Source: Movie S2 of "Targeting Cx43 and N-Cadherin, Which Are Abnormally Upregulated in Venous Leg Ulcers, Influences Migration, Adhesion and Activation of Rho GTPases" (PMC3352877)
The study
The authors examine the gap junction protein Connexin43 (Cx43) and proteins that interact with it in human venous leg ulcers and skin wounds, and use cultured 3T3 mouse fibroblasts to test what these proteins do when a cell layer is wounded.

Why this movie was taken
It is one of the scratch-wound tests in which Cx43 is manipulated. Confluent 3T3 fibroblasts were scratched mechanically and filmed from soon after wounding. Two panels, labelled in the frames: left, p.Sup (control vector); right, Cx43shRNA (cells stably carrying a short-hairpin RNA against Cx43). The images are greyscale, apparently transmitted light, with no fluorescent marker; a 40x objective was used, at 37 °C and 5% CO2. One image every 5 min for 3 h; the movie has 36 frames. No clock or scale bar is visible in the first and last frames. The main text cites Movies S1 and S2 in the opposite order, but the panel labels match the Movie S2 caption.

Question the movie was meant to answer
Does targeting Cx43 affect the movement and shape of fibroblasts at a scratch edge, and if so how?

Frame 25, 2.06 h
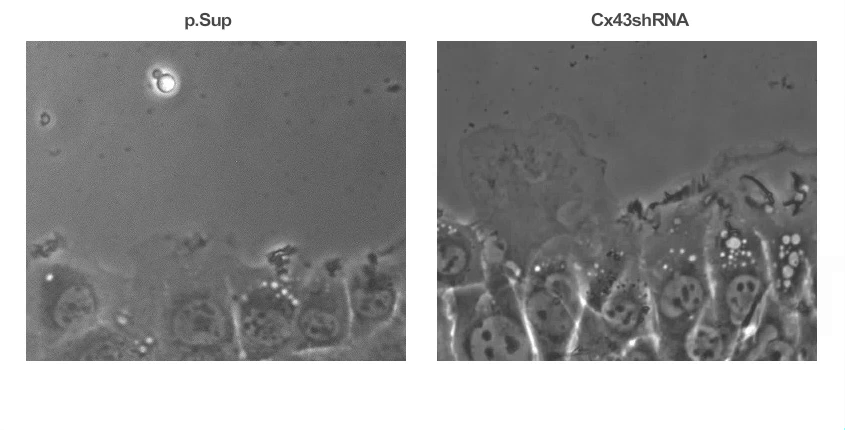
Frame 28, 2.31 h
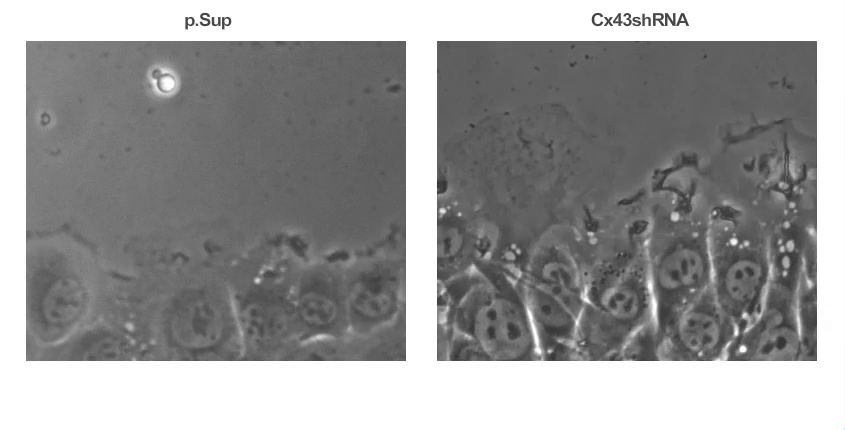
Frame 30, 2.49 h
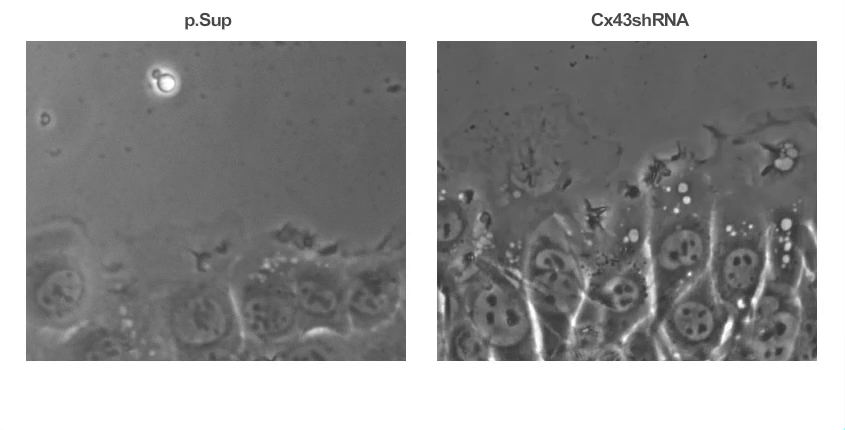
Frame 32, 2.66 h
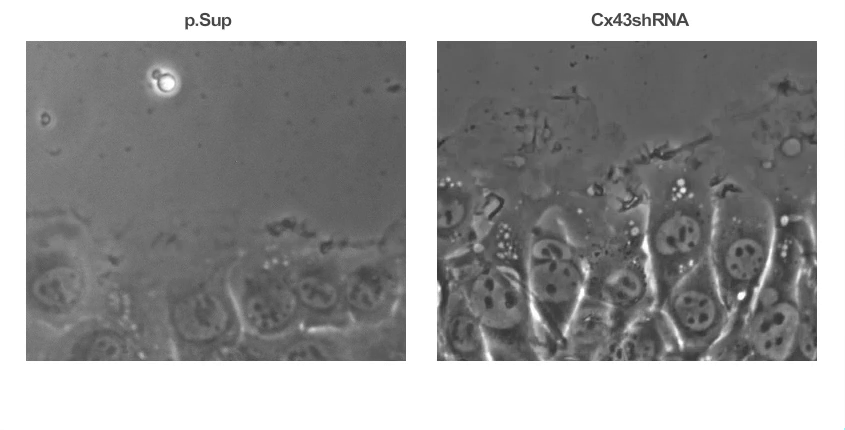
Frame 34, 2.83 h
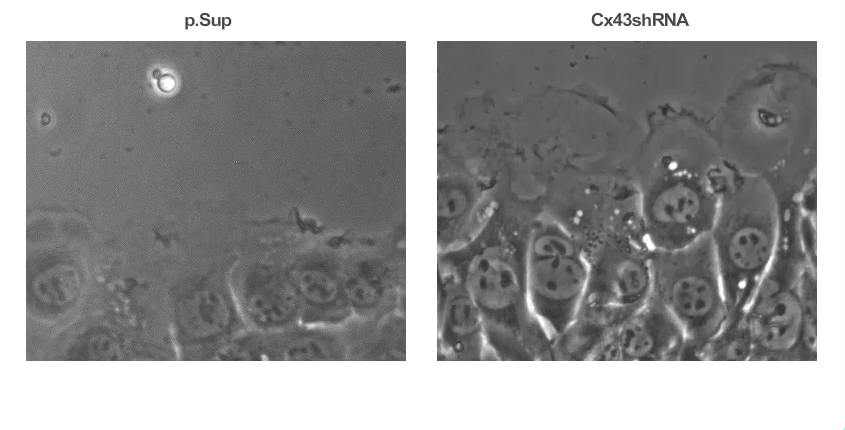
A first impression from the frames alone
A cell-cell boundary behind the front repeatedly raises cups that give way to vesicles. Seen: a bright curled knob sits at this boundary by about 1.97 h. It becomes a pale oval body capped by a dark fold at 2.14 h, a fold holding vesicles at 2.23 h, and a vesicle group at 2.31 h. A second looped, then U-shaped ruffle rises close by at 2.57-2.66 h, and pale vesicles lie in the adjoining margin at 2.83 h. A tight cluster of small vesicles persists nearby from about 2.49 h. The notes describe cups at or near the free edge, not this recurrent internal site. Known: macropinosomes can arise from dorsal ruffles. Inference: a neighbour's lamella pushing against or over this contact creates a hot spot where membrane is folded and taken in, perhaps including junctional membrane. Sealing is not resolved.

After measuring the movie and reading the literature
Repeated membrane cups where two edge cells meet
In one contact of each panel (2 contacts in all, one in Cx43-knockdown and one in control cells), the side of a wound-edge fibroblast keeps folding into cups beside bright vesicles, which looks like ordinary ruffling with probable fluid uptake rather than an effect of losing Cx43 or a general property of cell boundaries.

First, what could not be tested or came out against the finding. Nothing in this movie can show whether a cup sealed, took up fluid, or used the neighbour's membrane: that needs a tracer, membrane labels and faster imaging. The testable part, that folds favour cell boundaries, was not supported. Along three other knockdown boundaries over 21 frames, folds covered 0.058 of the area near boundaries and 0.072 mid-cell; with the free rim excluded at three depths the two were equal or near was lower.

What remains is a repeated event at one contact. In the Cx43-knockdown panel the right side of the left-most edge cell swells (frames 24-26), forms a dark ring around two pale bodies (27) and collapses (28-29); loops and a U-shaped fold follow (30-32), then vesicles (33-34) and new folds (35-36). Fold area is mostly low before frame 24 and nearly continuous afterwards, with a gap at 34. The zone travels with the left cell. The first reader's "internal" site is that cell's own side margin, overlooked because the neighbour's lobe reaches far ahead. Two of the reader's links fail: the bright knob at 1.97 h is a separate structure, and the tight vesicle cluster lies across the boundary with no traceable origin. Blob counts show no clean rise in vesicles after each cup.

The control panel has a similar place: one contact with folds or rings from frame 15 to 35 beside a lasting stream of vesicles (read by eye). So 2 contacts were found, one per panel, and the behaviour does not need Cx43 loss. Whether its rate differs cannot be said. Cups with pale bodies also form in open lamella. None of 3 other movies gives a clear repeat.

The best reading is ordinary ruffling at a side margin, probably with macropinocytosis. Curved ruffle, cup and phase-bright vesicle are described in mouse fibroblasts (PMC4689489), and ruffle-rich areas yield many macropinosomes in macrophages. What is left as new is only the lasting location, in two contacts.

The source paper reports that N-cadherin moves from membrane to cytosolic compartments in knockdown cells (Fig 3G), which makes junction uptake a fair question but is no evidence that these cups do it, since control cells make them too. No cups or vesicles at contacts were found in the text or in Figs 3, 4, 6 and 7; the supplementary images could not be seen.

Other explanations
(a) Contact itself makes a hot spot: about 12%. For: two contacts keep folding. Against: over the three other measurable shRNA boundaries (21 frames), folds were no commoner near boundaries. First test 0.058 near vs 0.072 mid-cell, near higher in 9 of 21 frames. Repeated with the free rim excluded by 12, 20 and 28 px: 0.054 vs 0.065 (9 of 21), 0.054 vs 0.059 (10 of 21), 0.051 vs 0.051 (10 of 21). Limits: hand-marked tips, automatic rim, some nuclear texture, reported site not included.
(b) Uptake of junctional or neighbour membrane: below 5% on this evidence. The paper's Fig 3G reports N-cadherin moving from membrane to cytosolic compartments in Cx43shRNA cells, which fits junction loss but does not show cups; the control cup site argues against a knockdown-specific link.
(c) Overlapping margins only looking like cups: about 15% for single frames. Against: ring and loop shapes at frames 27, 31, 32.
(d) Effect of Cx43 knockdown: below 5% for presence of the behaviour; a difference in rate is untestable with one field each.
(e) Imaging artefact: below 5%; no repeated frames by frame difference.

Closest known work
Nearest: PMC4689489 (opened): phase-contrast films of PDGF-stimulated mouse embryonic fibroblasts; irregular ruffle, C-shaped ruffle, cup, phase-bright macropinosome. Same morphology; differs in 10 s sampling, stimulation, subconfluent cells. What is left as new here is only the location: a lasting zone at the side of an edge cell, 2 contacts.
PMC8355319 (opened): macrophages; most macropinosomes form where adjacent ruffles collide, and ruffle-rich areas give many. Same repeating-zone idea; not about cell contacts.
PMC5738342 (opened): endothelium; small intermittent lamellipodia at lateral junctions, a few vesicle-like structures from VE-cadherin invaginations. Same place; no large phase-bright cups.
PMC10281519 (opened): N-cadherin internalisation in collective migration; cites Rac1-modulated macropinocytosis in E-cadherin uptake (Bryant 2007, not opened).
PMC10399049, PMC4896261 (search entries only): gap junction endocytosis and annular junctions; a different route.

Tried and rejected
General boundary hot spot: no enrichment for any of three window depths in all frames or either half, nor after excluding the free rim at three depths. The only mixed result: for the shallow window, near exceeded mid in 11 of 21 frames although the mean was lower. Per boundary at 20 px exclusion, B4 0.059, B5 0.067, B6 0.034 against mid-cell 0.059: B5 slightly higher, B6 lower.
Cup-then-vesicle sequence by blob counting: not clean.
Automated rim and ridge detection missed much of the thin left lobe and some boundaries, hence hand-marked tips. Control polar map picked up vesicle gaps and nuclear texture and was not used. S1 contains many repeated frames and S3 has no clear repeat.

